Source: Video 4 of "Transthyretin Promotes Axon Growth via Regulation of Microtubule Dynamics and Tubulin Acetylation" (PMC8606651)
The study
The authors ask whether TTR, a plasma and cerebrospinal fluid protein, affects microtubule dynamics and axon growth in mouse peripheral neurons, using cultured dorsal root ganglion neurons and sciatic nerves from wild-type and TTR knockout mice.

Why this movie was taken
It belongs to a set of ex vivo recordings of uninjured and crushed nerves. The text cites Videos 3 and 4 together for wild-type Thy1-EB3-YFP mice; by order, this is probably the crushed nerve, in an axonal region distal to the crush, collected 3 days after injury. The file has no caption, so it could instead be the uninjured nerve. EB3-YFP marks growing microtubule plus ends, seen as moving spots (comets). Single panel, spinning disk confocal, signal shown dark on a pale background. Methods state 60 frames over 2 min (about 2 s apart), but this file has 75 frames, so timing is unsure. No clock or scale bar is seen in the frames shown.

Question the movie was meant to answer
How do EB3 comets behave in wild-type sciatic nerve axons, and does their number, speed or duration differ between crushed and uninjured nerves?

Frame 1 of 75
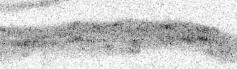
An axon in a wild-type sciatic nerve explant keeps a pool of EB3-YFP spread through its cytoplasm, some of it concentrated in short streaks that are probably growing microtubule plus ends. EB proteins recognise the nucleotide-dependent lattice formed just behind a polymerising tip and lose their sites as that lattice matures, so a comet exists only while its microtubule grows. In other axons most plus ends point away from the cell body, so comets mainly run toward the terminal and reveal which way the axon is oriented. The recording asks how many tips grow here, how fast and for how long, and whether a crush changes that.

One broad, continuous axon crosses the field, with part of a thinner fibre alongside; the surrounding nerve is nearly signal-free, as expected if Schwann cells and many other axons do not express the neuronal reporter. Several dense patches lie along the shaft, the clearest elongated with the axon near its bend, so growth may be spread along the shaft rather than confined to a tip. One noisy frame cannot separate moving comets from static accumulations. The axon is not fragmented; if this is distal to a 3-day crush, it could be regrown or spared, but continuity alone does not identify the condition.

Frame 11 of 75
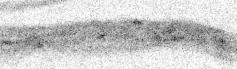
Microtubules are polymerising at many separate points along this axon, and the tips that can be followed all advance the same way, toward the bend. At least four EB3-YFP spots make stepwise progress along the shaft, some near the upper edge and others deeper or low in the cytoplasm. They are therefore comets, which settles the first note's doubt for these spots. The shared direction indicates a uniformly oriented array; because axonal microtubules elsewhere point plus-end out, the nerve terminal probably lies beyond the bend.

Growth runs already differ in length. One comet just beneath the upper edge advances for about nine frames, yet it and a bright deeper neighbour are hardly evident by frame 11. Another, far back on the upper edge, can be followed from frame 1 through frame 11, though it dims after frame 9, and a mid-shaft tip also lasts the whole interval. A loss probably means that the microtubule paused or began to shrink, removing EB3's binding sites, although a tip leaving the focal plane would look the same, and dimming alone does not prove that growth stopped. New spots appear mid-shaft, so growth may restart locally. This does not yet distinguish a crushed from an uninjured nerve.

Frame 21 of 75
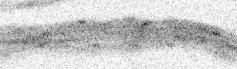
Microtubule growth continues along the whole visible shaft, with tips being lost and replaced while the array keeps one polarity. The EB3-YFP comet ahead on the upper edge advances steadily toward the bend, then fades after about frame 18 and is hard to find by frame 21. Well behind it on the same edge, a second comet brightens at frame 16 and moves the same way. It is not a new tip: dim signal at frames 11 to 15 joins it to the comet that set out from the rear of the upper edge at frame 1. Its microtubule has therefore grown for about twenty frames, and the faint stretch more likely reflects a shift in depth or in EB3 loading than a stop. A third comet follows the axon's curve into the bend.

The traceable comets advance by similar steps, and none clearly reverses, supporting a uniform plus-end-out array. Low in the shaft, EB3 is drawn into a long streak along one line, strongest at frames 16 and 17, probably because several tips grow along one bundle.

Growth durations thus vary widely, and a run judged only by its bright frames will seem shorter than it is. The axon itself keeps its shape.

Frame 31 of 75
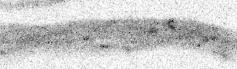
Microtubule growth keeps turning over without a change in polarity: as some tips stop being detectable, others appear behind them, and every comet I can follow still advances toward the bend. One EB3-YFP comet just beneath the upper edge runs from frame 23, is sharpest at frames 24 to 26, then becomes diffuse by frame 28 and is no longer distinct at frame 31. Its tip probably stopped growing, although drift out of focus could also blur it.

Low in the shaft, one comet fades after frame 24. A second, already visible well behind it at frame 21, follows nearly the same path and is still advancing at frame 31. Because both tips are present together for several frames, they belong to different microtubules, probably in one bundle, and are not one microtubule that shrank and was rescued. The follower emerges where the earlier low streak resolves into separate spots at frames 22 and 23, supporting the idea of several tips growing along one line.

Just before the bend, two comets now lie side by side, so neighbouring microtubules can grow simultaneously. Without a comparison nerve, this turnover does not reveal injury status.

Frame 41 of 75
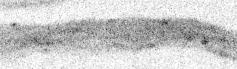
Neighbouring microtubules grow independently in this axon, starting, lasting and stopping on their own schedules while their shared polarity holds. The low EB3-YFP comet that was trailing another at frame 21 can be traced in almost every frame through frame 41, in fairly even steps toward the bend. That run of about twenty frames covers nearly half of the visible shaft, so some tips sustain growth without an obvious pause.

Beneath the upper edge, one elongated signal at frame 34 resolves into two spots by frame 36, and by frame 38 the leading spot has pulled ahead. These are probably two tips on adjacent microtubules, polymerising at somewhat different rates. A mid-shaft comet meanwhile advances briskly from frame 31 to 35, then takes shorter steps, roughly half as long, and carries less EB3 until it fades at about frames 39 to 41. Slowing together with a shrinking comet is what a tip would show as its polymerisation runs down, since slower growth leaves less young lattice for EB3, although a tilt out of focus could add to it.

At frame 41 a compact spot appears far back on the upper edge and another just before the bend. They may be new or rescued tips, but their movement is not yet established.

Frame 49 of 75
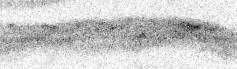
Microtubules keep growing toward the bend, but one EB3-YFP comet now runs the other way. The spot far back on the upper edge at frame 41 proves to be a comet, advancing evenly through frame 49. Nearer the bend, two comets run forward at similar rates from about frame 42, both most compact at frame 46. By frame 49 they form one dense patch, probably tips on neighbouring microtubules too close to resolve.

Between them and the rear comet, a compact spot is clear at frame 45 and steps backward in every frame through frame 49, at roughly the forward comets' rate and along one line. Five evenly spaced positions make a chance series of unrelated spots unlikely, and no backward run of this quality precedes it. It probably marks a minus-end-out microtubule, so the array is better called almost uniformly than fully polarised. A rare reversed tip need not mean damage: in cultured adult sensory neurons about 98% of comets run outward, leaving a small backward minority (PMC12876149). One such comet cannot identify a crush.

The long-lived low comet and the spot before the bend are no longer distinct after frame 41, having stopped growing or left focus.

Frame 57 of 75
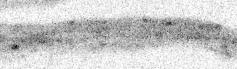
Microtubule growth keeps a strong forward bias, and a burst of tips now enters the low part of the shaft farthest from the bend. One EB3-YFP comet there enters by about frame 50, sharpens by frame 53, advances evenly through frame 56, then dims and blurs. A fainter tip runs just below it, and another follows nearly in its track, so the compact spot at frame 57 is a new arrival rather than the first comet stalled. Tips running both in file and side by side fit a bundle of several microtubules in this low part of the axon.

Beneath the upper edge, the rear comet continues forward, with at least two others ahead advancing at similar rates. The dense patch near the bend spreads into separate spots that move on, supporting two neighbouring tips. The backward comet is no longer visible after frame 49. A short run ends the same way in either direction, when the tip stops growing or leaves focus, so its loss does not argue against one minus-end-out microtubule; no second backward run joins it. Two compact upper spots at frame 57 cannot yet be called comets.

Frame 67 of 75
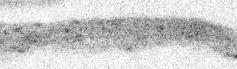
Microtubule polymerisation stays active and forward-biased, with growth runs now easiest to follow in the half of the shaft farther from the bend; tips in the half nearer the bend are becoming fewer or harder to detect. The low EB3-YFP comet that blurred at frame 57 is only faint at frame 58, regains a compact spot at frame 59 on the same course, and keeps advancing toward the bend. It broadens from frame 62, is strongest at frame 65 and is diffuse by frame 67. One tip has thus probably grown for some sixteen frames since it entered, with a dim spell rather than a stop. The broadening may mean a second tip alongside it or a shift in focus.

On the low line behind it, the compact arrival of frame 57 takes a short step forward and dims by frame 59. Another comet enters at about frame 61 slightly nearer the lower edge, advances through frame 66 and is dim at frame 67. Other tips advance along the lower edge mid-shaft and in the rear upper cytoplasm from frame 64.

Of the two upper spots left open at frame 57, the one nearer the bend moves forward, with dim frames, to about frame 64 and is a comet; the other has no clear continuation. I see no convincing backward run, and injury status remains undetermined.

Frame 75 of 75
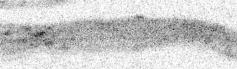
Microtubules keep assembling toward the bend up to the last frame, but most detectable growth now lies in the half of the shaft farther from the bend. There, about four bright EB3-YFP tips are present per frame, as at the start, whereas the half nearer the bend has fallen from nearly five to between one and two. Fewer tips may be growing there, but the slight loss of signal and movement of the axon leave a shift in focus as likely.

One comet beneath the upper edge can be followed forward from about frame 68 to frame 74, sharpening at frames 72 and 73. Another hugs the edge farther ahead from frame 70 through frame 75 and seems to take shorter steps, so neighbouring tips probably polymerise at different rates. Near the bend, a third advances through frame 73 and is then lost.

On the low line, the tip that was dim at frame 67 is clear again at frames 69 and 70 and can be followed, more faintly, to frame 75. It has probably grown since about frame 61 and is still growing. The dense streak in the rear shaft at frames 74 and 75 forms where several forward-running tips converge, so it is probably a crowd of comets rather than one.

No convincing backward run appears. The axon keeps an almost uniformly plus-end-out, dynamic array, but injury status and any crush effect on comet number, speed or duration need calibrated timing and a comparison nerve.

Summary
The axon maintains a dynamic microtubule array in which individual plus ends start, grow and stop while the shaft keeps its form. EB3-YFP binds the young lattice behind each growing tip, so a comet lasts only while its microtubule polymerises. By frame 11 several tips were advancing at separate sites toward the bend, and forward runs continued to frame 75 (about 2.5 min if frames are 2 s apart). From other axons, this direction probably points to the terminal.

Runs varied. Some faded within about ten frames, while others lasted some fifteen to twenty: along the upper edge from frame 1 to 23, and low in the shaft from 21 to 41, 50 to 66 and 61 to 75. Several of these dimmed on the way and brightened again on the same course. One comet ran backward at frames 45 to 49. Late in the movie, bright tips became scarce in the half nearer the bend. Losses probably mark pause or shrinkage, new spots nucleation or rescue, though focus changes could mimic either.

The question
Partly. In this wild-type axon, EB3 comets are spread along the shaft and move almost entirely one way (frames 1 to 75), with a single clear backward run. Several are present at once. Runs last from a few frames to about twenty, and most speeds lie within a roughly twofold range, with differences between neighbours (frames 36 to 38 and 70 to 75).

The movie cannot show whether crush changes number, speed or duration. In the companion wild-type recording (Video 3), comets also all run one way at a similar number of image units per frame, and about half as many sustained runs are detected. Those are single axons of different contrast, and neither file states its condition, so the difference cannot be assigned to injury. Scale and timing are uncertain, and noise and focus loss make counts and durations minimum estimates.

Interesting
First, tips follow one another low in the shaft. At frames 21 to 24 two are in view together on nearly the same path, so they are separate microtubules, probably in a bundle, rather than one repeatedly rescued. Later low tips run in file and also side by side. I am moderately sure; kymographs with labelled tubulin, or electron microscopy of the same region, would test it.

Second, a comet stepped backward in five consecutive frames (45 to 49) at about the forward rate, and no comparable backward run appears in this movie or in Videos 3, 5 and 6. A minus-end-out microtubule is the likeliest reading, with moderate confidence. In cultured adult sensory neurons about 98% of comets run outward (PMC12876149), so one exception does not signal injury. More axons per condition would show whether such runs change after crush.

Third, neighbouring tips sometimes advance at different rates (frames 36 to 38), and one mid-shaft comet slowed and dimmed before fading (frames 35 to 41). Local tubulin supply, regulators or lattice state could explain this, but so could tilt through the focal plane. Confidence is low to moderate; fast volumetric imaging with calibrated tracking would test it.

Fourth, about 43% of tracked comet positions lie in the upper third of the axon, against 27 to 30% in each of the others. Growth may favour that cortex, or those tips may stand out against less cytoplasmic signal. Confidence is low; three-dimensional comet maps normalised to microtubule density would decide.

